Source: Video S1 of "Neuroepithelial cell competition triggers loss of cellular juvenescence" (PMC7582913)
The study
The authors use HypoE-N1 cells, a neural progenitor line derived from mouse fetal hypothalamus, cultured as a monolayer as an in vitro model of neuroepithelium. They mix in a small proportion of cells carrying doxycycline-inducible, EGFP-tagged oncogenic RAS (RASV12) and test how the two cell types affect each other.

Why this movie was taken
It is part of the basic description of the mixed co-culture (normal to RASV12 cells about 100:1, near confluent). Green is RASV12-EGFP and marks the RASV12 cell; normal cells carry no label and are seen only in the grey transmitted-light image, which the on-screen text calls phase contrast. The first frame shows grey only and the last green only; how the channels are arranged in between is not stated. Filming began 8 h after doxycycline was added, on an Olympus IX83 at 37 °C, one frame every 10 min for 24 h; the printed clock (apparently h:min:s) runs from 00:00:00 to 21:00:00. No scale bar is visible in the frames seen.

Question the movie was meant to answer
What, if anything, happens over time to the shape, position and green signal of a RASV12 cell surrounded by normal cells?

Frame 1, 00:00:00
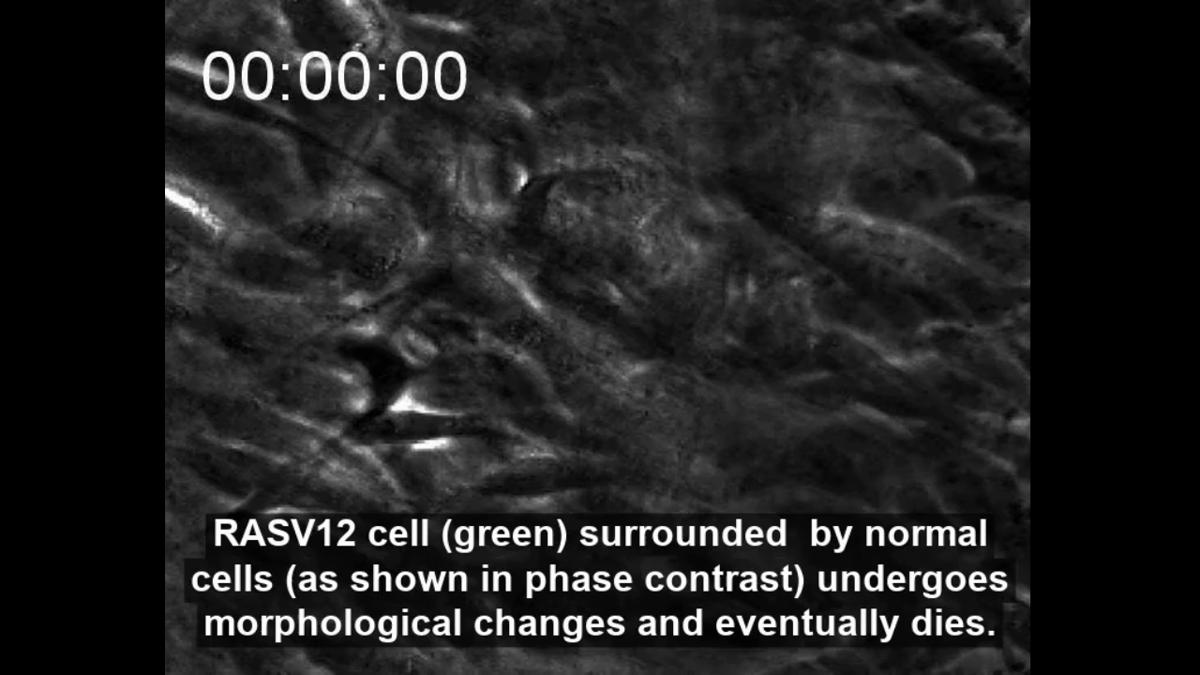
Hypothalamic progenitors (HypoE-N1) form a crowded sheet here, a simplified neuroepithelium in which each cell is held by adhesion to its neighbours and to the substrate. About one cell in a hundred carries doxycycline-inducible EGFP-RASV12. This RAS mutant hydrolyses GTP poorly, so it stays active and keeps driving pathways such as RAF-MEK-ERK and PI3K, which control growth, survival, actomyosin tension and adhesion. The EGFP tag reports the amount and location of the fusion protein, not its signalling. In other epithelia such as MDCK, RASV12 cells are often squeezed out apically, but only when normal cells surround them. The experiment asks whether these progenitors treat a mutant neighbour in a similar way; the caption says the cell dies, which the frames have yet to show.

Filming starts 8 h after induction, so RASV12 has probably begun to accumulate. The sheet looks settled: most cells are flat, elongated and closely packed, with low-contrast borders that suggest thin, overlapping margins. One dark, angular gap with bright edges probably marks a place where cells have not closed up or are pulling apart. No EGFP is displayed, so the RASV12 cell cannot be identified, and no cell is clearly rounded up or fragmenting.

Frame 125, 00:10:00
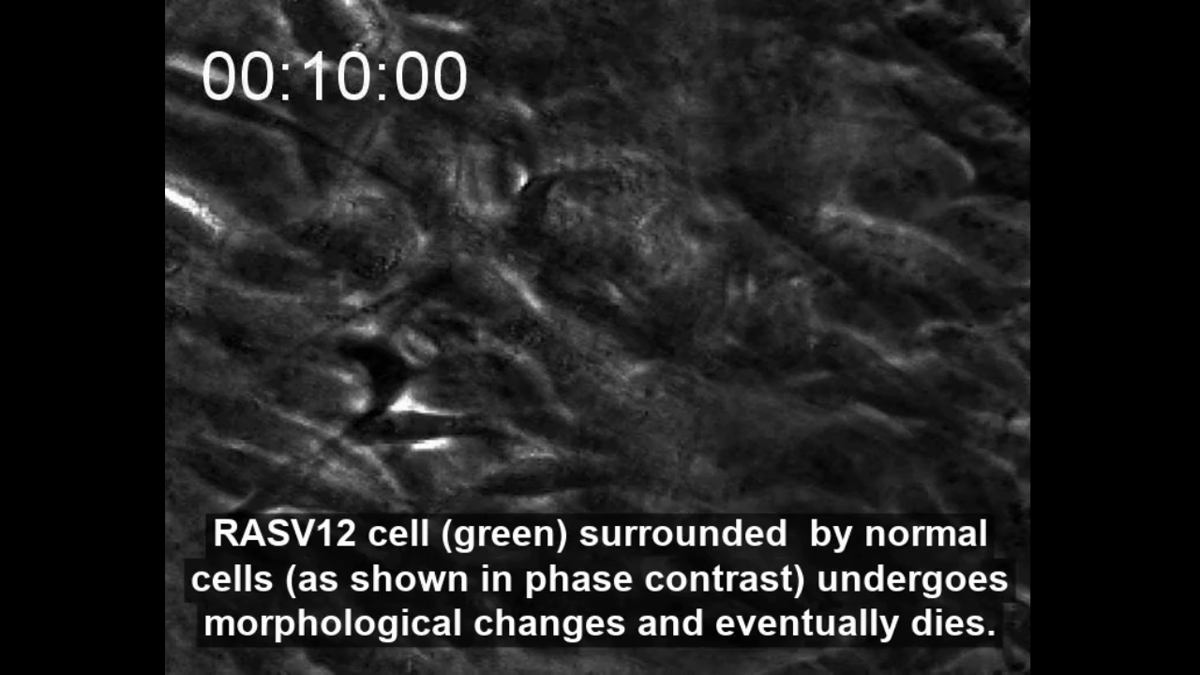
The sheet shows no visible change over these 10 minutes: no cell rounds up, blebs, divides or leaves the layer, the angular gap between cells neither opens nor closes, and no EGFP-RASV12 is displayed to pick out the mutant cell.

The match extends to the fine granules inside the cells. Living cells normally shuffle vesicles and ruffle their thin margins within minutes, so this may be the opening image still held as the clock advances. I would therefore not read it as evidence that the progenitors are motionless or their junctions unusually stable. If it is a new exposure, it only argues against a fast event such as abrupt contraction or extrusion in this interval. The RASV12 protein would probably be accumulating meanwhile, but grey transmitted light cannot report that.

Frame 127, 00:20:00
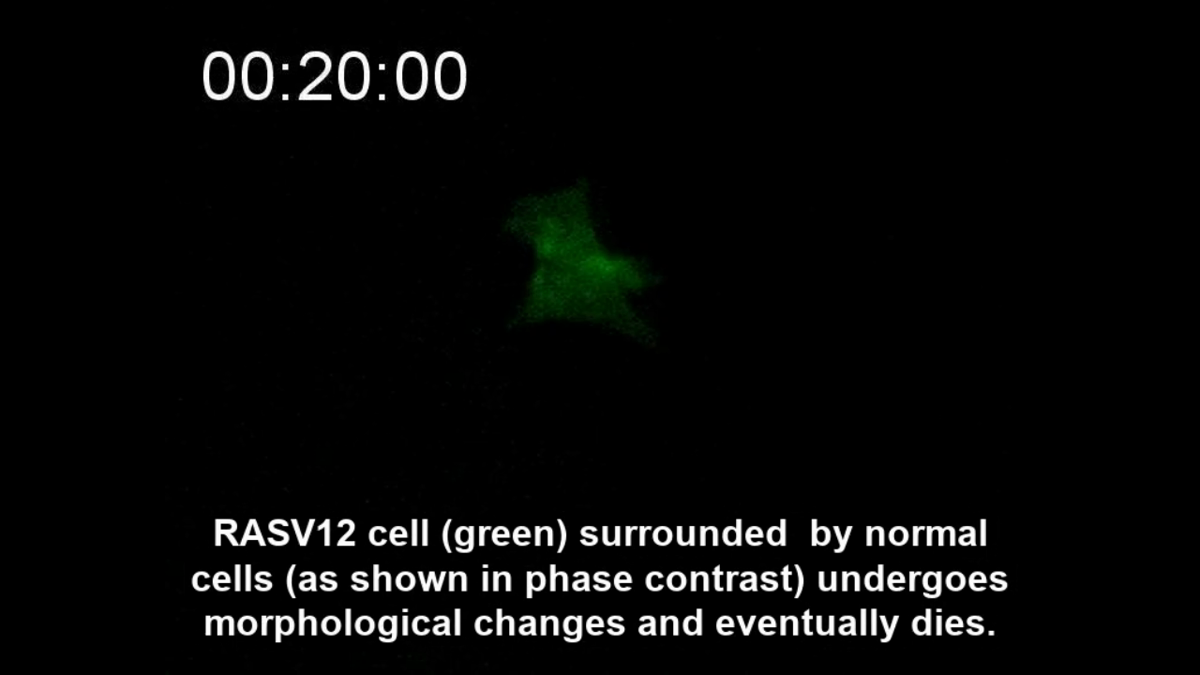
One RASV12 cell is now identifiable, alive-looking and still well spread among unlabelled neighbours. Its sudden appearance reflects a switch from transmitted light to EGFP, not expression turning on within 10 minutes; the fusion protein has probably been accumulating since doxycycline was added. The cell is angular, with inwardly curved edges between pointed corners. Such edges usually form where actomyosin pulls a margin taut between adhesions, although neighbours pressing in or overlapping could shape them too.

EGFP-RASV12 extends into the thin corners, with two brighter patches near the middle. Lipid-anchored RAS normally occupies the plasma membrane and Golgi-related membranes, so the patches may be internal membrane or simply thicker, folded cell. The cell shows no rounding, blebbing or fragmentation, so it gives no sign of dying yet. If the two channels line up, it does not border the angular gap, but one corner points toward it from less than a cell's width away. The gap was there before any change in the mutant, so a link is neither shown nor ruled out. Its neighbours' response cannot be seen in this channel.

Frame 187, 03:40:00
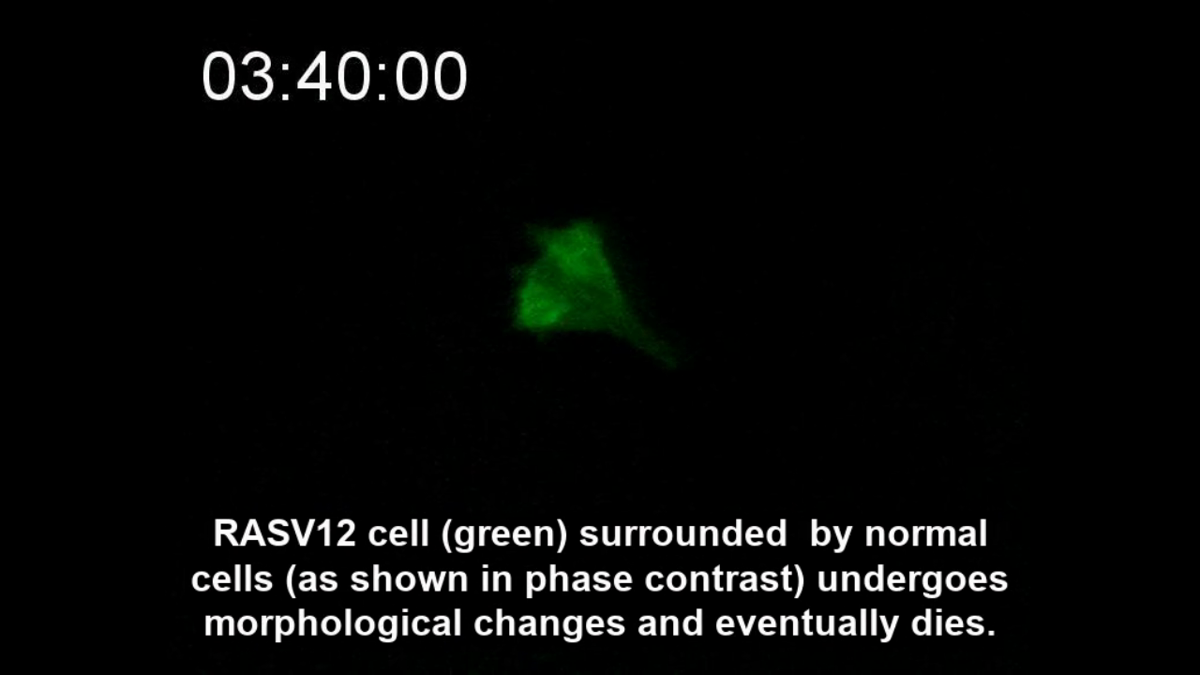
The RASV12 cell is alive and remodelling, trading a broadly spread shape for a compact body with one long process. Its short side projection is drawn in during the first couple of hours while the neighbouring corner lengthens into the process. On the opposite side, small knobbed extensions come and go, then the upper corners pull back mostly after 02:30. Selective loss of adhesions under actomyosin tension, which active RAS can promote, would probably produce this; crowding by unlabelled neighbours could contribute, but they are not shown.

The bright patches shift from one edge to the top and then to the opposite lower corner, briefly forming a narrow band. That favours membrane ruffles or folds over the Golgi I considered earlier. EGFP-RASV12 brightens mainly from 03:00, through continued synthesis, thickening of the contracting cell, or both. The surviving process and the intact body argue for partial retraction, with no sign yet of death or clear extrusion.

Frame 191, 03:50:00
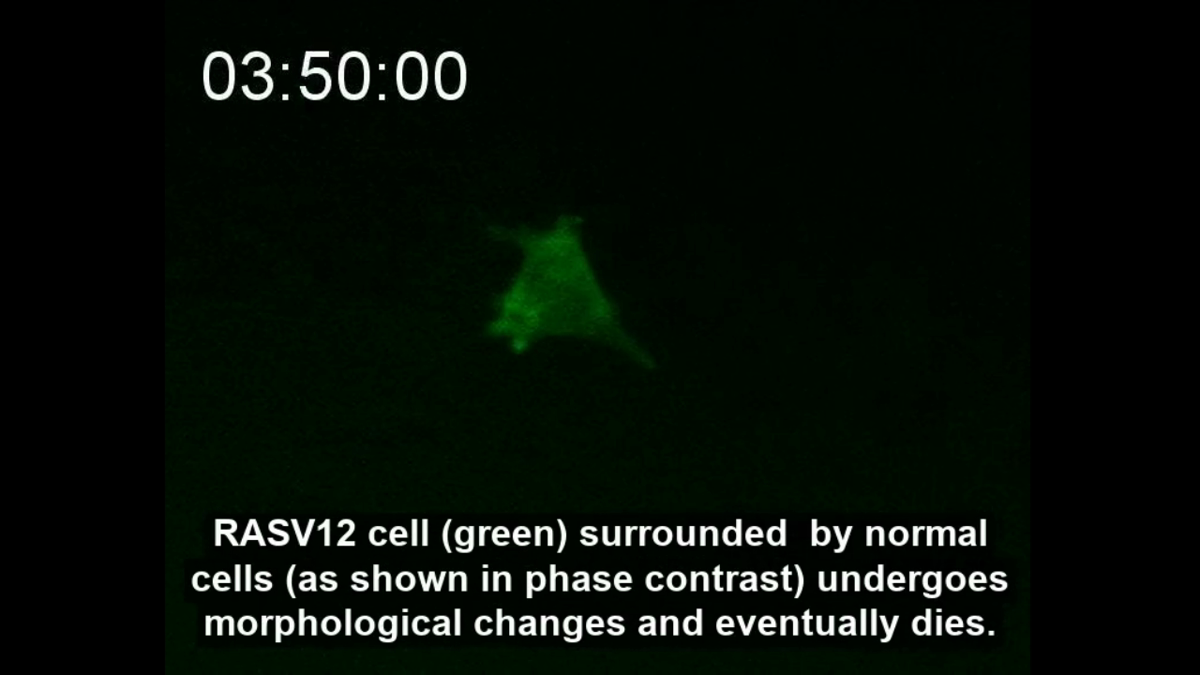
The RASV12 cell keeps its compact body and long process but is probably pushing out membrane again, so its earlier retraction is not a one-way collapse. A thin projection reaches out from an upper corner that had drawn back, and the opposite lower corner, a smooth bright patch 10 minutes ago, now carries small knobs beside a dark spot with an EGFP-RASV12 rim. Sharper focus may exaggerate the new detail.

The rimmed spot could be a circular ruffle or a large vesicle. Active RAS drives ruffling and macropinocytosis in other cells, so either would fit and would support the membrane-fold reading. Early blebbing is the alternative, but the knobs are confined to one corner and the body is intact.

The background glow also changes and the whole cell is displaced, process included, so I would not read its dimmer EGFP as protein loss or the displacement as migration.

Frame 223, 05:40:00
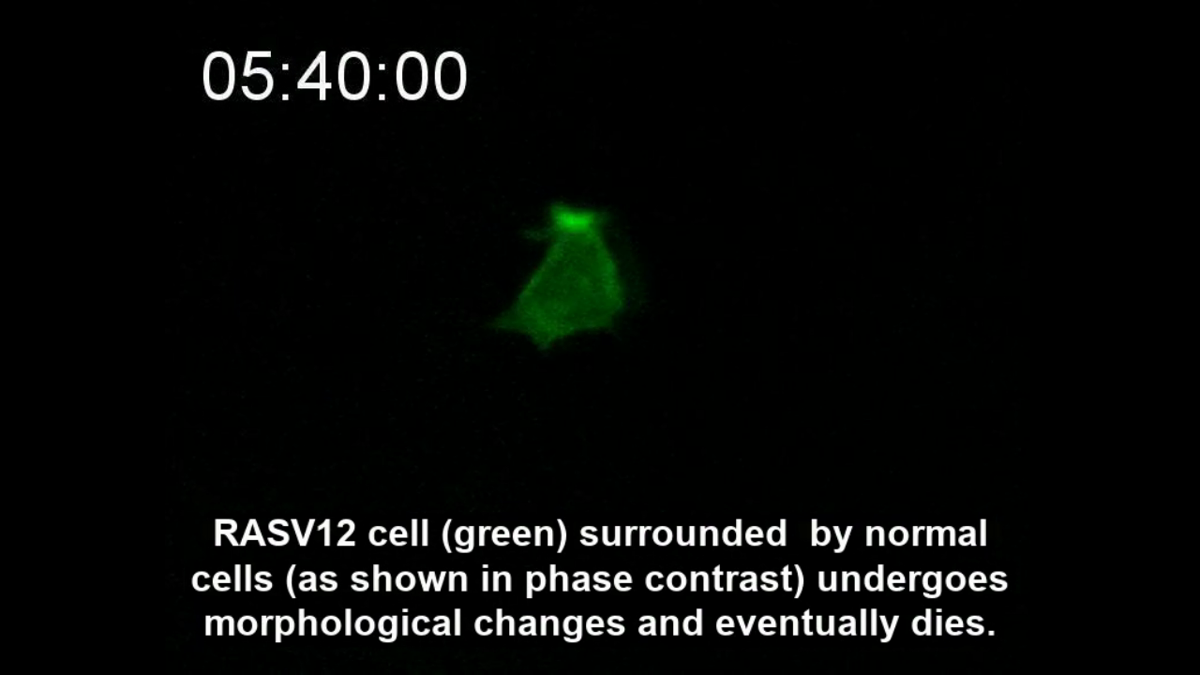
The RASV12 cell exchanges one lopsided shape for another: it withdraws its long process and gathers membrane at the opposite, narrow end. The process thins to a thread by 04:30, is short by 04:40, and by 05:20 that corner is blunt and rounded, so this formerly persistent anchor was only temporary. Adhesion turnover and actomyosin pulling probably retract it, though a thin remnant could lie out of focus.

EGFP-RASV12 then concentrates abruptly at the narrow end, as a compact spot by 05:20 that flattens into a band by 05:40. The tip more than doubles in brightness while the rest of the body stays about the same, so local folding or ruffling of membrane is likelier than new synthesis; a thickened, contracting tip is the alternative. The cell does not move toward either end, so this is a redistribution of membrane and not evidence of a new migratory front. The fainter outline around the body fits RAS at the plasma membrane.

The rimmed spot is gone by 04:10, as a transient ruffle or macropinosome would be. The knobs give way to pointed projections that extend and shorten, which weakens the early-blebbing reading. The body is intact, with no sign of death.

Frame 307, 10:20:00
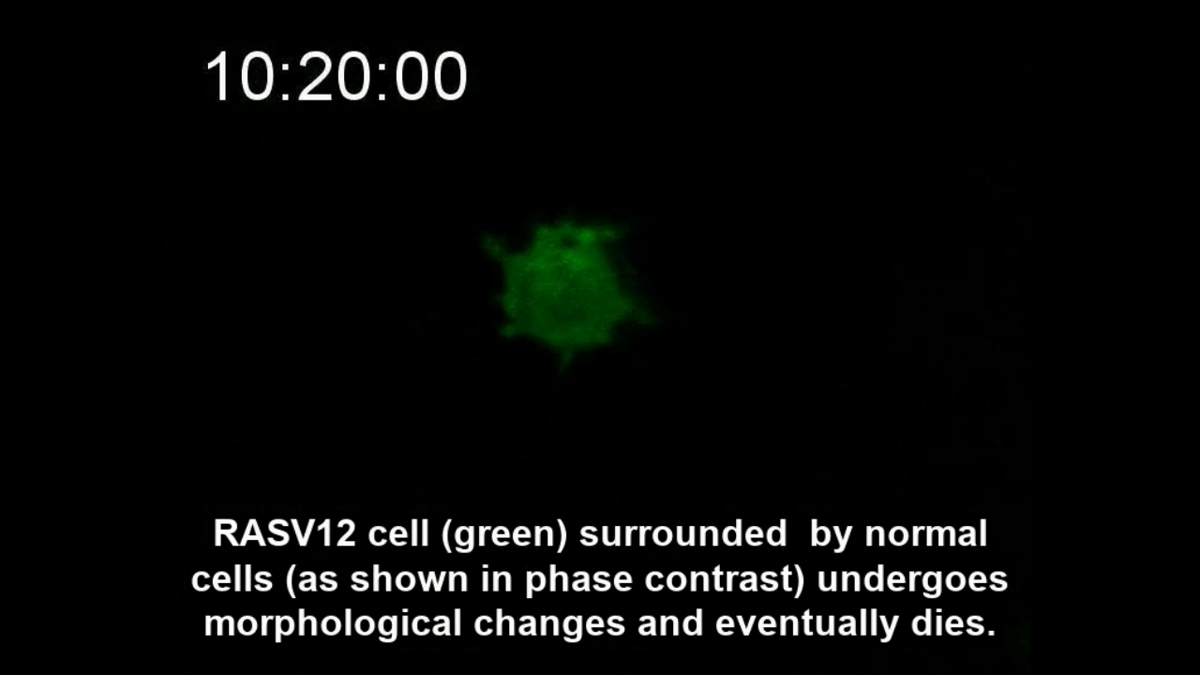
The RASV12 cell loses its lopsided shape and becomes a compact, many-pointed cell, but it is not shrinking: its footprint widens by roughly a fifth over these hours. Most of the change is early. At 06:20 the narrow end still holds its dense EGFP-RASV12 while the body shortens and rounds. By 06:30 that concentration is dispersing, and by 07:10 the end has broadened and short spikes stand out around the margin. The outline then evens out slowly, keeping its place.

The dense patch disappears without the body brightening, which together with the wider footprint fits folded membrane flattening out. A small EGFP-rimmed ring at 06:20 and dark holes near the broadened edge from 06:50 suggest continued ruffling or macropinocytosis, though gaps between projections could look similar.

The spikes are probably filopodia or fibres held at scattered adhesions all round the cell. One persists with a knobbed tip to 10:20. A cell letting go of its substrate would usually lose footprint, so spreading evenly in all directions explains this shape better than contraction toward detachment. The body remains intact, with no clear death or extrusion.

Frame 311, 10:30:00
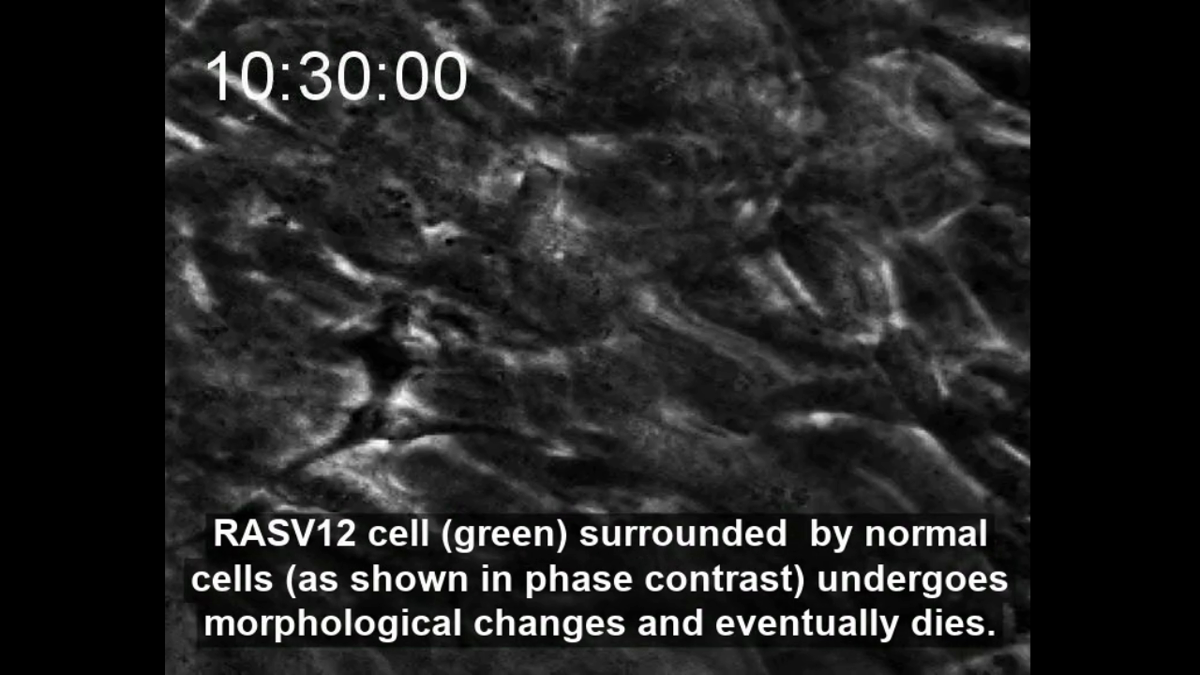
The normal progenitors still form a continuous sheet around the place where the RASV12 cell sat 10 minutes ago, so any response has not opened an obvious space around the mutant. The view has returned to transmitted light, so the missing EGFP-RASV12 says nothing about protein loss or death.

If the two channels line up, the mutant's compact, spiky body falls on a dim, finely granular area whose lower margin carries a bright edge, without the bright, refractile ball expected of a detached or extruded cell. It is therefore probably still flat within the layer, although thin neighbours may overlap it. A bright granular patch lies just inside its ruffled upper edge and could be folded membrane or vesicles, but might equally belong to a neighbour above or below.

I should soften my opening reading of a "gap": this very dark, bright-edged structure has long tapering arms, so it may instead be a slender, optically dense cell with a phase halo.

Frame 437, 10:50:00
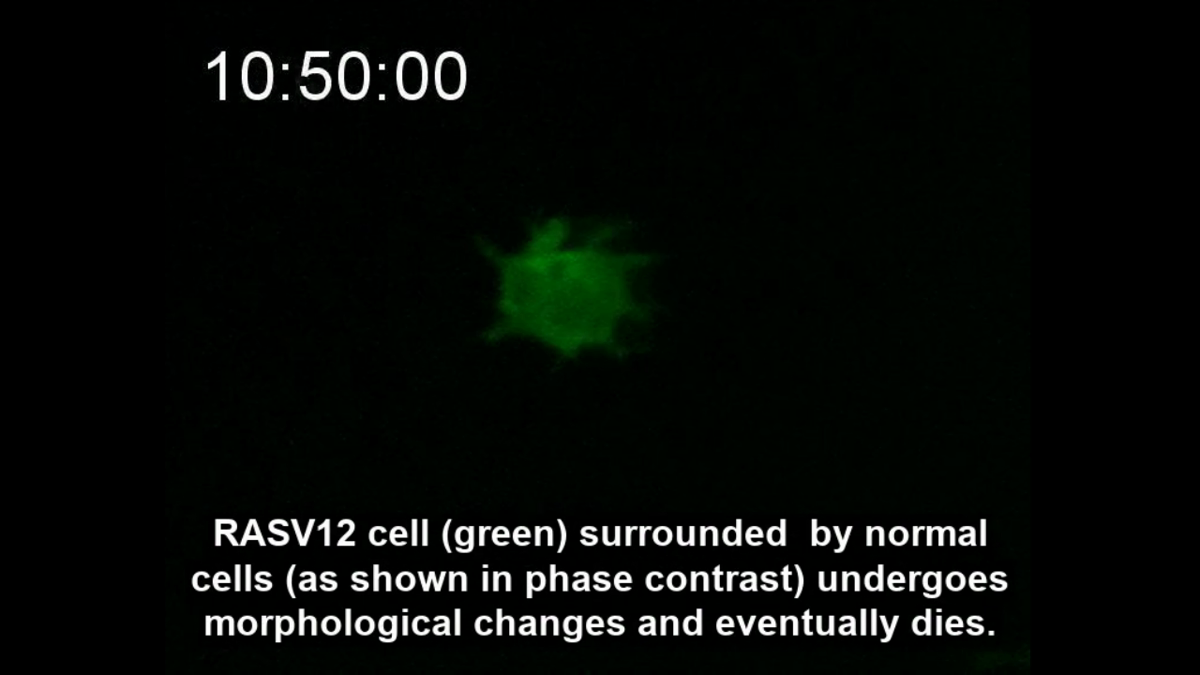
The RASV12 cell is still compact, intact and probably attached 30 minutes after it was last visible, so its change of outline has not led to detachment or death. EGFP-RASV12 fills the body and runs into tapering spikes around most of its margin. Spikes pointing in several directions suggest the cell still grips the substrate or its neighbours at scattered sites, although some may be newly extended filopodia. The body covers at least as much ground as before, so the spikes are not simply threads left behind by a shrinking cell.

A thicker, blunt projection stands on the upper edge, with small dark spots near its base. Continued ruffling and macropinocytosis driven by active RAS could explain both; a bleb is the alternative, but it would be a single one on an unbroken body.

The normal cells' granules match exactly from 10:30 to 10:40, as in the opening pair, so that view is probably a held still. It gives one moment of the sheet, not evidence that the neighbours stayed motionless for 10 minutes.

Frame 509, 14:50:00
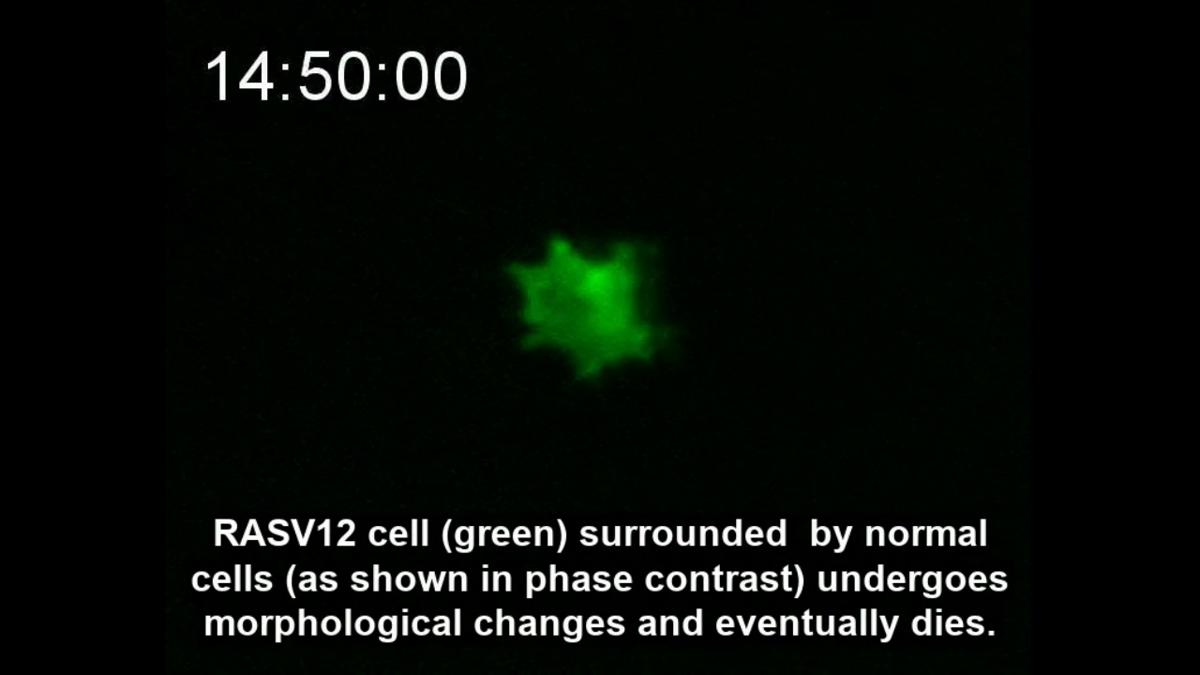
The RASV12 cell holds a compact, attached shape for four more hours while it keeps reworking its surface, with no step toward detachment or death. Its footprint changes by less than a tenth. Several anchor points last: a projection seen on the lower edge from 11:40 marks the same place at 13:10, and the upper corner that carried the blunt projection stays knobbed. The tips are livelier. A thin extension shoots from that upper corner at 13:30 and is back to a point by 13:50. Long-lived attachment sites with fast tips suggest working actin on stable adhesions, more than passive retraction fibres. Blebs usually retract within minutes, so the bleb alternative weakens.

EGFP-RASV12 forms an upper-edge band at 11:30, streaks across the body by 12:50 to 13:30, then a dense zone along one straightened flank by 14:50. Moving folds or ruffles would explain this. The total signal also rises by more than half over an almost constant footprint, so continued synthesis or a thicker cell probably contributes; much of it comes in one jump at 11:40, where a focus change could help. Tension or a pressing, unseen neighbour could straighten the flank.

